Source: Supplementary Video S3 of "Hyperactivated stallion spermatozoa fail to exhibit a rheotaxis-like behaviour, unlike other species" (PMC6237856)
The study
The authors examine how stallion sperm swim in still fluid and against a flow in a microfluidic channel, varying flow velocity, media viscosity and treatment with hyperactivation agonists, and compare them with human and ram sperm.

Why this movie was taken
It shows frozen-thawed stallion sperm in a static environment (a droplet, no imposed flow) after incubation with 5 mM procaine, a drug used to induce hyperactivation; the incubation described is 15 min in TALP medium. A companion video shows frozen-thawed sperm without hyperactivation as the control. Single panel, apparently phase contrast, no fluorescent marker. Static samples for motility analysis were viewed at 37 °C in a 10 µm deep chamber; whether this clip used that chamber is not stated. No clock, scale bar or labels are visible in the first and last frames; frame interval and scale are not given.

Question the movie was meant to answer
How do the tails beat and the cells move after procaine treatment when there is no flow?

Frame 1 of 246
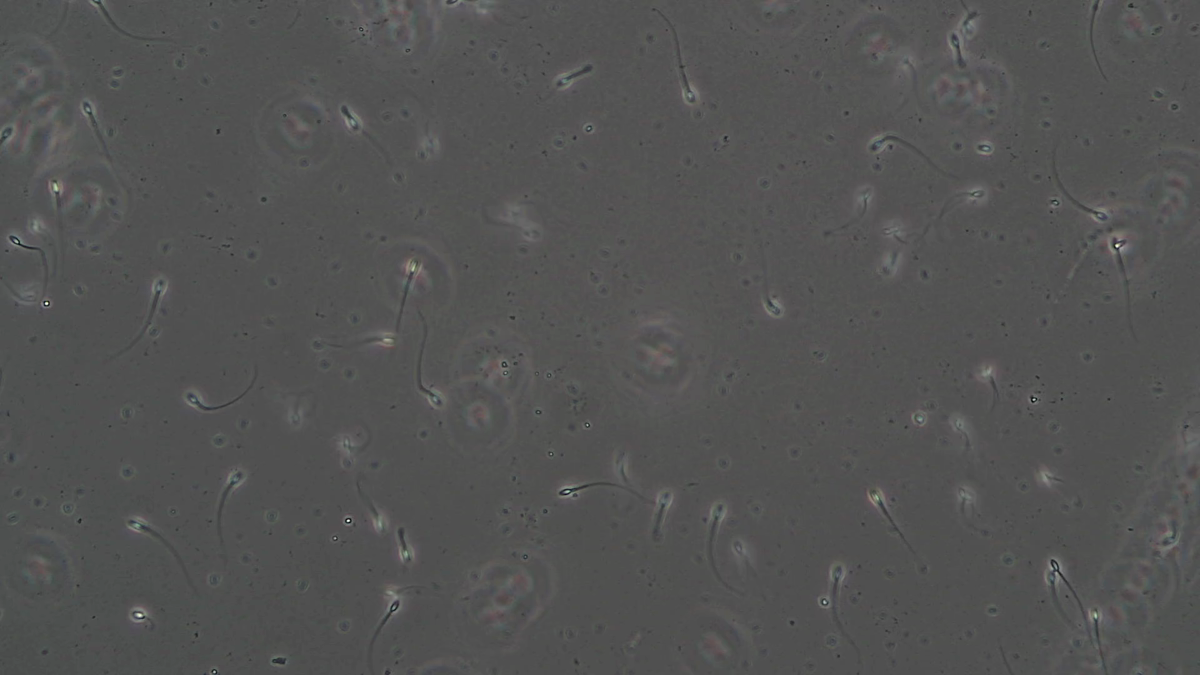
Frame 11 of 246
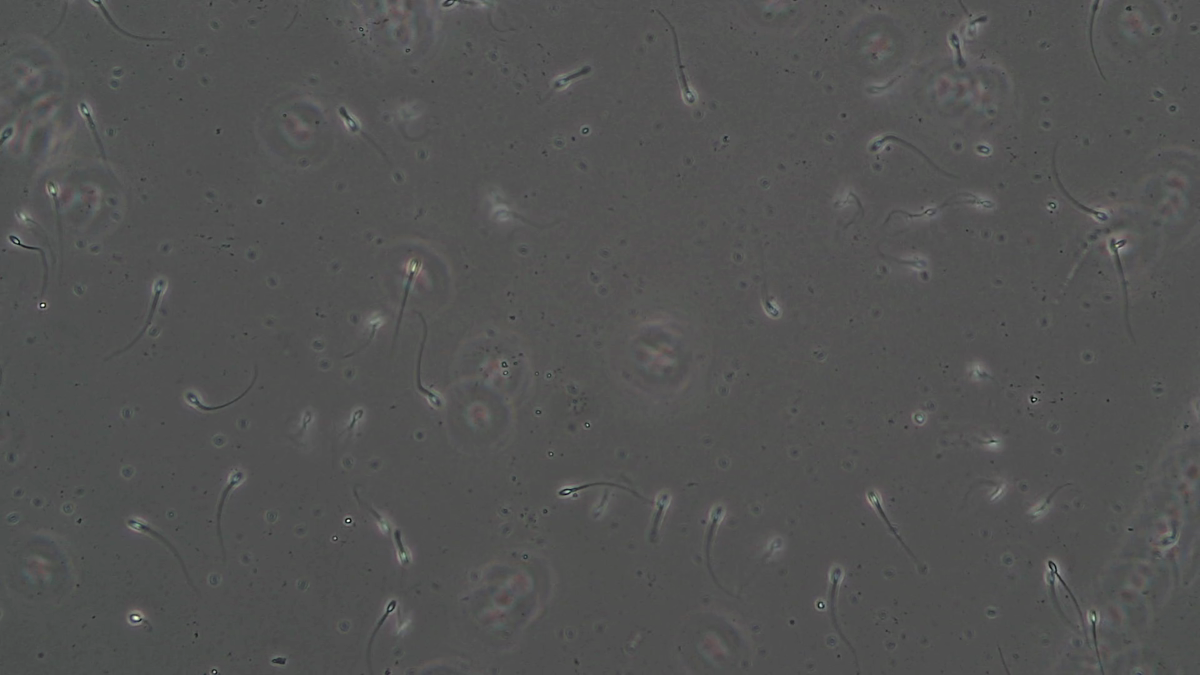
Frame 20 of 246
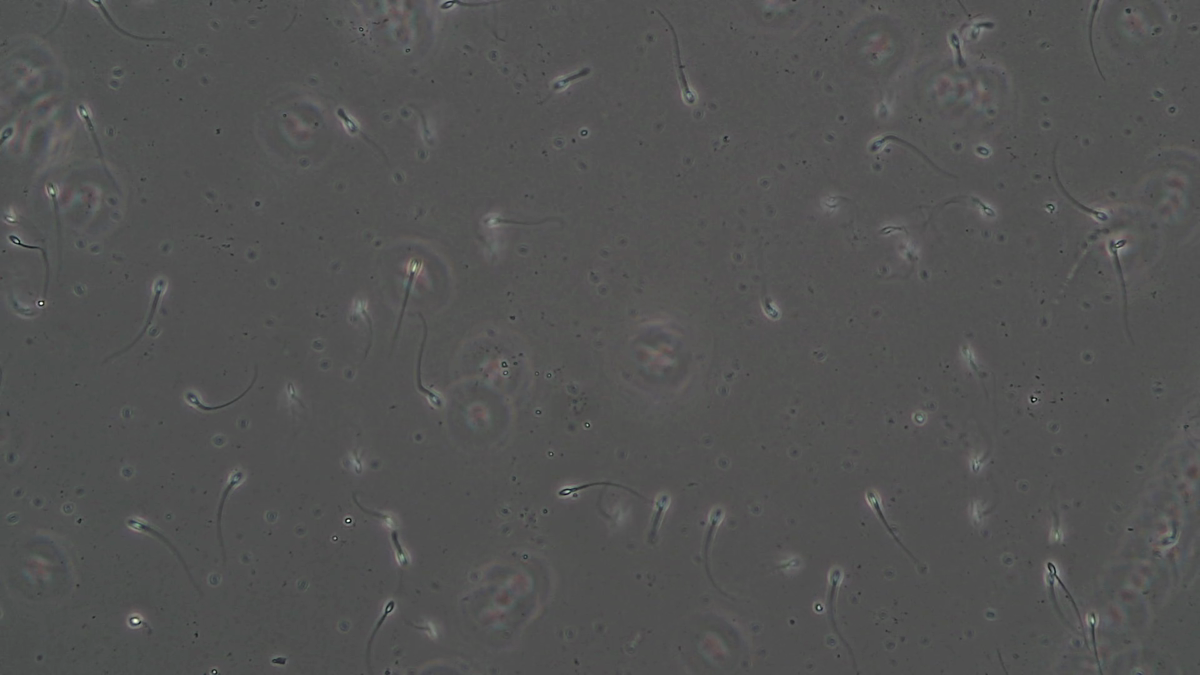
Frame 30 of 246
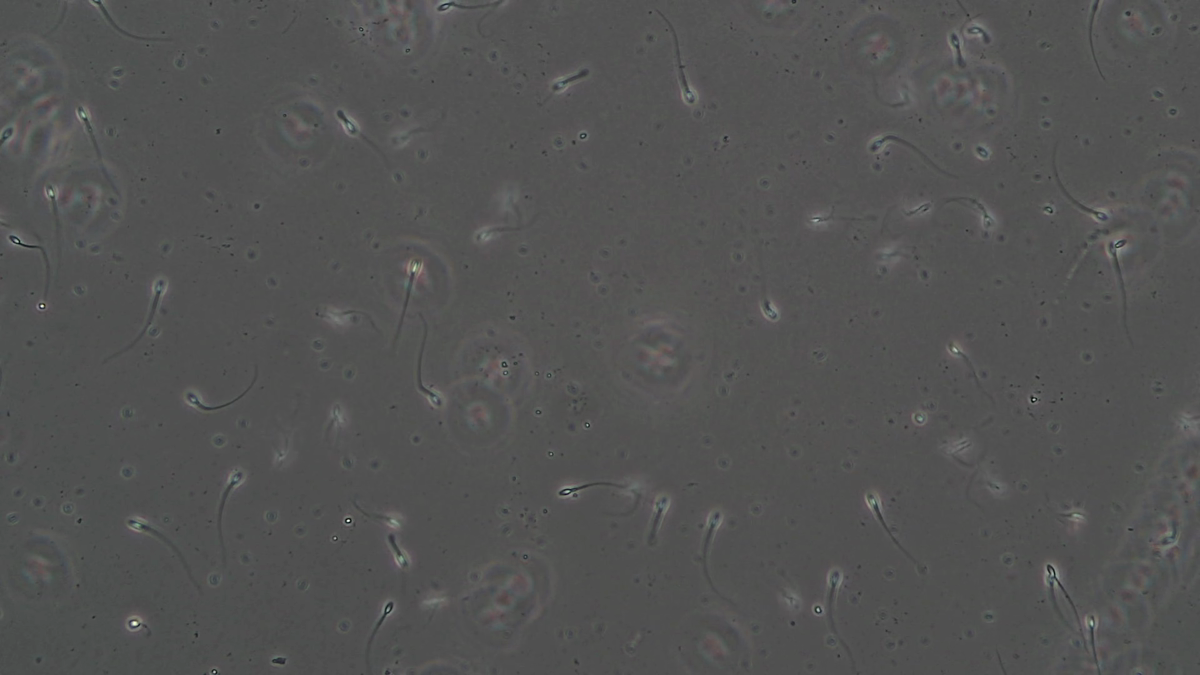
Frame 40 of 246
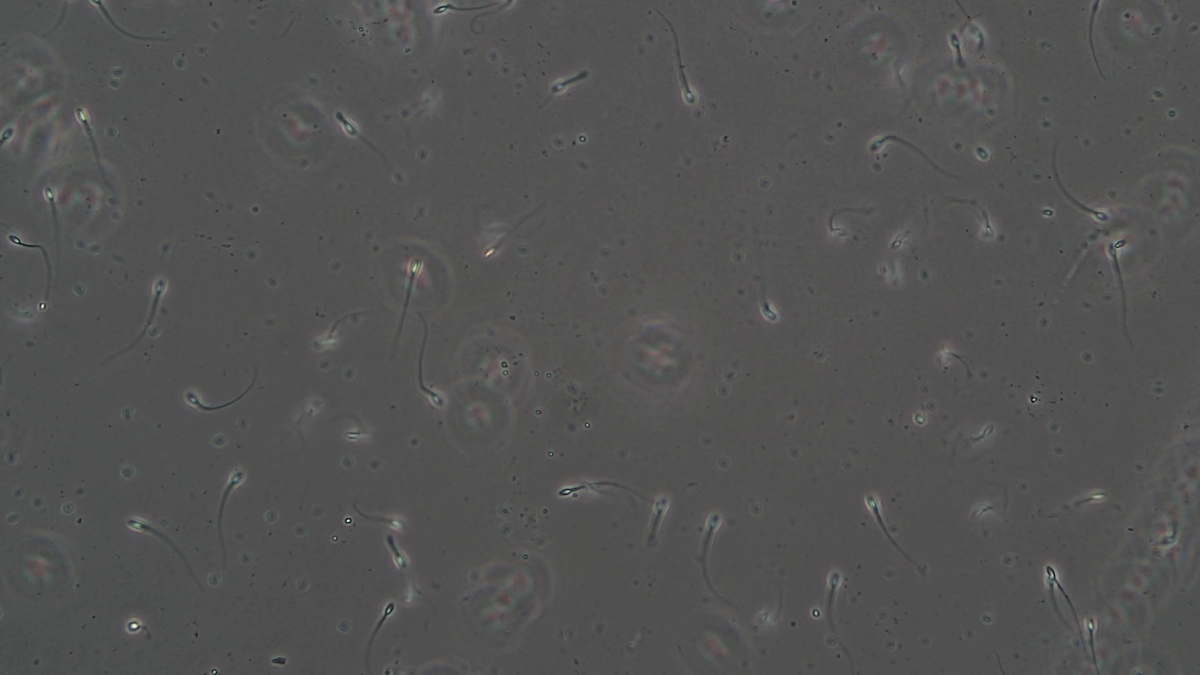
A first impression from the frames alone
Net displacement of tightly looping sperm is close to the passive drift of an inactive neighbour. Seen: over the clip the inactive long-tailed sperm moves down the field while a nearby ring-shaped particle stays put, so the field itself is not shifting. The two inner loopers end displaced in the same direction by a similar amount, roughly two thirds to nearly all of the inactive cell's shift, despite about seven and ten full turns each. Inference: once drift is subtracted, their own beating yields almost no net travel, a stronger statement than 'little net progress'. It also means the nominally static preparation has slow local fluid motion that would bias displacement measurements. Loop phase at the end points limits precision.

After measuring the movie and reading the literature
Slow fluid drift carries some looping horse sperm
In a drop described as still the fluid creeps slowly, and in this one clip most measured looping horse sperm shift at about the pace of inactive neighbours, but in a second treated clip most do not.

The test that mattered most, repetition, came out against the broad reading. In the second procaine-treated static movie only one of four loopers moves with the local drift; one goes nearly opposite. What remains is a limited statement about one clip.

That clip does contain moving fluid. All 17 passive objects tracked move down the image within an 18-degree fan at 0.18±0.06 px/frame, while adherent sperm and dirt stay fixed. Three of three other static movies also drift, each in its own direction (S4 rests on five objects). Drift is a recognised nuisance: a bovine study seals its capillaries to avoid it.

Procaine makes many of these sperm turn in tight, star-shaped loops. For the two loopers the reader named, turn counts agree but displacements do not fit well. The upper moved about a third to a half of the inactive cell's shift plus a similar distance sideways; the lower moved about 72 px against about 44, swinging roughly 20 px to each side. The lower is outside the scatter of passive objects, the upper is outside by one of two methods.

Among other loopers in the clip the idea does better. Of twelve seeded, seven could be fitted over many frames. All seven move down-field, subtracting nearby passive motion reduces their net motion in seven of seven, and all fall within the passive 90th percentile. A second method covering nine, including the lower named cell, gives eight of nine reduced and seven of nine within. Yet passive cells differ among themselves by up to about 0.12 px/frame, or 29 px per clip, so agreement does not prove that beating yields no travel.

The control movie had two circlers that could be fitted, each for fewer than two turns; neither matches drift. That is too few to compare treatments.

Seen: slow flow, and most measured loopers in this clip displaced with it. Untested: what drives the flow, how deep each cell lies, and why some loopers wander. Bull sperm that mix circling and wandering are described, and similar switching could explain the strays, but I did not test it.

The source paper already calls these cells non-progressive and reports halved straight-line velocity. Text and the figures on static or hyperactivated cells show no drift correction. Without scale or frame rate I cannot size the bias, and nothing here overturns the treatment effect.

Verdict: drift confirmed; net displacement close to passive drift holds for most measured loopers in this clip only. It is an ordinary caution about measuring net travel.

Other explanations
(1) Stage or registration drift: excluded, adherent sperm fixed; 1%.
(2) Loop centres move by imperfect loop closure and share direction by chance. For: S5 3 of 4 outside scatter, D outside. Against: all 9 S3 loopers in the window method move down-field (cosine with local drift 0.67-1.00). As main cause in S3 15%; as an added component in some cells 90%.
(3) Active response to flow: no S3 looper of the 9 moves upstream; mean lag -0.030±0.023 px/frame, raw Mann-Whitney p=0.07, not significant and equally expected for cells nearer a wall. S5 a moves against drift, one cell only. 3%.
(4) Loop phase at endpoints: reduced by whole-loop fits and a second method, which still disagree for C and G.
(5) Inactive cells partly stuck, so poor flow tracers: true in part. Neighbours at (665,500) and (718,512) drift at 0.108 and 0.237.

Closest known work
Nearest: PMC6237856 (source, opened): same cells, non-progressive; no passive reference.
PMC13187331 (opened, keyword passages): hyperactivated bull sperm circle, wander or switch; circling has about tenfold lower diffusivity than wandering. Same: circling gives little spread. Differs: species, agonist, external flow reduced rather than measured.
PMC11019440 (opened, passages): bovine sperm capillaries sealed 'to avoid drifting of the sample liquid', so drift is a known nuisance.
PMC7692530 (opened, passages): donkey sperm, kinematics depend on chamber and field; waits for fluid to stop.
PMC4354980, PMC8387022 (search results only): circling from non-rolling asymmetric beat; rolling and flow.
Left as new: only the drift measurement in these particular clips and the per-cell comparison.

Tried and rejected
Nearest-detection tracking lost E, F, H and late D at crossings. The 11-looper average was rejected because failed fits, H above all, dominate it; the 7-cell set was thus chosen on fit quality and excludes named cell D. First S2 circler centres were contaminated by passing cells; redone by track fits, only two usable at 1.4 and 1.8 turns. Frame-by-frame matching of loop-centre and drift fluctuations was not run. No µm/s conversion: scale and frame rate are not given. Flow movies S1, S6-S8 not opened.

